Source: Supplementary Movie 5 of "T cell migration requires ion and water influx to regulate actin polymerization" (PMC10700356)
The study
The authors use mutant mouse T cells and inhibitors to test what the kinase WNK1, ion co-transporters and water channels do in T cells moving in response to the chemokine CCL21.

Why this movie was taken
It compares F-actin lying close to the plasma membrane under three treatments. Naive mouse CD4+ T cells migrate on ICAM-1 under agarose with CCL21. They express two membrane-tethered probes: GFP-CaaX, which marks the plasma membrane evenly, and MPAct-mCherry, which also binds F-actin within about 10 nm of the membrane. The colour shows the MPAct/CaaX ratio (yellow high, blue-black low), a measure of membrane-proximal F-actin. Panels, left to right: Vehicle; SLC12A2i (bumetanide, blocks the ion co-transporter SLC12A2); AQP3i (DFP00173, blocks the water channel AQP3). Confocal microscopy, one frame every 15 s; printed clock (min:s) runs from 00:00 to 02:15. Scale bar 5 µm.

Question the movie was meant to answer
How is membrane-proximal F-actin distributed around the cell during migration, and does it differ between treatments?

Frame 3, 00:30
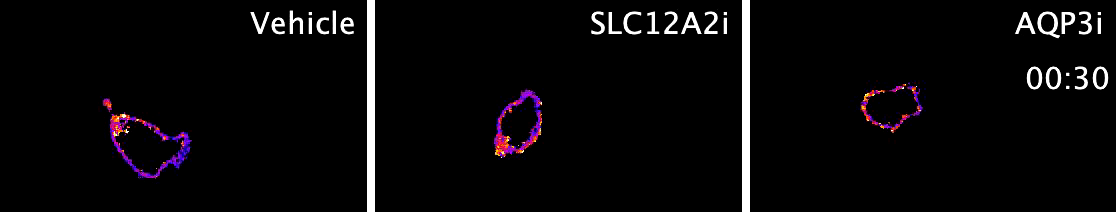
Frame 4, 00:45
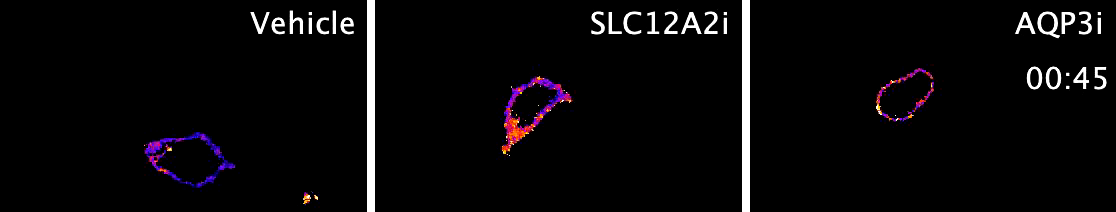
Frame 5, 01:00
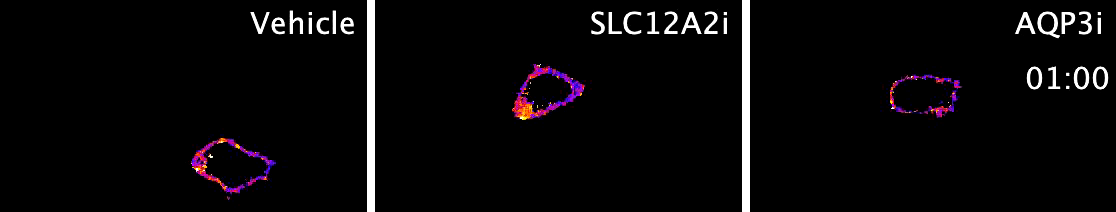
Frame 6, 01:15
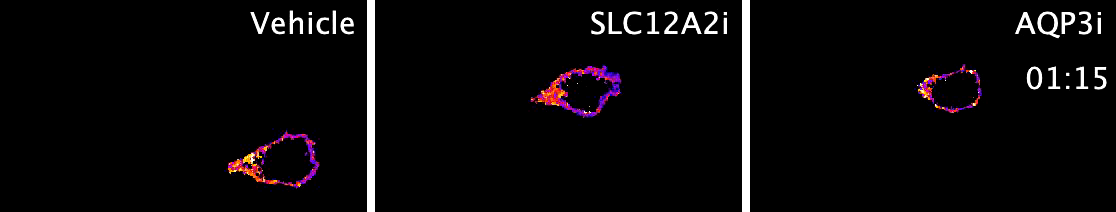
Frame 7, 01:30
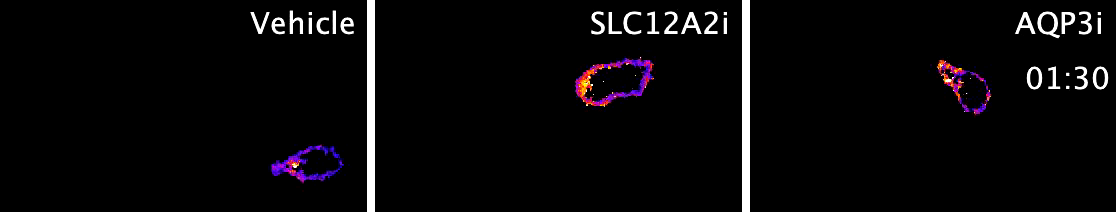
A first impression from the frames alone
Membrane-proximal F-actin falls and recovers across the whole cortex while front-rear polarity persists. Seen: the MPAct/CaaX ratio drops around front, flanks and rear at 00:45, recovers at 01:00-01:15, drops at 01:30-01:45, recovers at 02:00 and drops at 02:15. The rear stays above the front in the low phases. The recoveries argue against bleaching. The falls at 00:45 and 02:15 come without a large loss of outlined area, and the recovery at 02:00 comes while the outline is still small, so a simple change of plane explains this poorly. The clearest recovery (02:00) coincides with near-stalled advance, and the next fall with renewed protrusion. Known: ezrin-family linkers and cortical actin turn over within seconds to tens of seconds. Inference: a cell-wide signal, such as a Ca2+, PIP2, RhoA or ezrin-phosphorylation pulse, may rhythmically loosen and refasten the cortex on top of the steady front-rear gradient. The background describes a spatial pattern, not a temporal one.

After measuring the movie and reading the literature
Whole-cell actin swings are probably a scaling artefact
In one of three migrating T cells, a colour map of actin near the membrane dims and brightens all over, but front, rear and even pixel noise change by nearly the same factor and the paper's own plot of what appears to be that cell varies less, so a scaling change is likelier than a cell-wide loosening of the cortex.

The raw GFP and mCherry traces, which would settle this, are not in the files, so the cause below is inferred.

The question is whether a migrating T cell loosens and refastens actin from its membrane all at once while keeping its front-rear difference. The colour change is in the file, in one cell of three. The vehicle outline's median index runs 72, 82, 69, 38, 83, 102, 43, 32, 92, 30, and the two inhibitor cells vary much less (CV 13% against 47%). Two details fail: the recovery at 02:00 loses the front-rear gradient (1.18), and the dip at 01:30 comes with a 45% loss of outlined area. The last frame is cut by the panel edge.

The form of the change argues against biology. In four of four dim frames, colours look like bright-frame colours multiplied by about one half: a gain simulation reproduces the upper tail and a true ratio fall displayed over the printed range of Fig 5b does not. Relative pixel noise is 0.25-0.33 in all ten frames, and front/rear contrast is 0.56-0.63 in seven of ten. Some measurements go the other way: near-black pixels exceed the gain prediction, frames 1 and 5 do not fit pure scaling, the within-frame noise offset is not zero, and saturated-pixel counts rule out percentile autocontrast. The responsible step is unidentified.

A real swing shown from a zero minimum would look the same, so the paper's plot matters. Fig 5a,b appears to be this cell at frame 2. Its mean ratio over 20 frames has a front interval hidden in the plotted point, which I convert to about 15% variation or less, assuming the interval is over frames. A threefold swing does not fit; a 14% one (0.84-1.27 with a fixed range) does. I therefore give a gain artefact about 65%, a modest real swing 15%, and a shifting optical section 13%.

No link to speed, area or time was detectable with n of nine or ten, and calcium, PIP2, RhoA or ezrin causes are untested. The paper reports only spatial polarity; its multi-cell analysis normalises each cell, and its time heatmaps look normalised per row. Cortical actin waves over tens of seconds in mast cells (PMC11378572) and Rho GTPase waves in migrating cells (PMC7380942) are the nearest opened work; both propagate. Only an in-phase, whole-cortex change would be new, and one cell with an unexplained scaling signature does not establish it.

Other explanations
1. Real whole-cell fall and rise of membrane-proximal F-actin, 1 of 3 cells: about 15%. For: two channels acquired simultaneously; turnover times plausible (established knowledge); a 14% swing fits Fig 5b. Against: needs the displayed floor to equal the unbound-probe baseline to look like gain; no detectable relation to speed or area; 15 s sampling and three dips cannot establish a rhythm. Ca2+, PIP2, RhoA or ezrin as cause: wholly untested.
2. Change of optical section (single plane is stated for the paper's GFP-fusion imaging, inferred for MPAct): about 13%. For: area falls 45% into 01:30; raw channel intervals in Fig 5b are wide. Against: 00:45 dims with little area loss, 02:00 brightens while still small.
3. Unequal laser/detector gain between 488 and 585 nm lines: about 6%. For: gives one common factor. Against: Fig 5b front CI.
4. Bleaching: about 1%; repeated recoveries exclude it as the main cause.

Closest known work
Nearest opened: PMC11378572 (passages), regular cortical actin/formin waves in mast cells, periodicities 67.9 and 39.3 s after drug release, checked against a membrane marker. Same: repeated cortical actin change over tens of seconds. Differs: waves at the TIRF surface, no MPAct, different cell.
PMC7380942 (passages opened): front Rho/Rac oscillations with waves reaching the rear in migrating cells. Differs: propagating, not in phase, no membrane-actin probe.
PMC10700356 (source, passages read): same probe and apparently same cell, steady gradient only.
Abstract only: PMC5904302, review of cortical rhythms and waves; PMC7013973, ezrin T567 phosphorylation affects migration and mechanics.
What would be left as new, if real: in-phase whole-cortex change with the front-rear ratio kept, in a T cell. Searches did not find that; the original MPAct paper was not returned.

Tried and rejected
Bleaching: no time trend. Coupling to speed or area: none detectable, low power. Percentile autocontrast: saturated counts unequal. Within-frame noise regression for the display zero: scattered, confounded by patchiness. Worry that dim edge pixels forced the near-zero intercept: repeated on eroded outlines with simulated nulls; the upper tail still favours gain in 4 of 4 dim frames, the near-black fraction does not. First segmentation caught label text in some SLC12A2i frames, replaced. Movie 3 brightness CVs 7-20%: single-channel, not a ratio control.

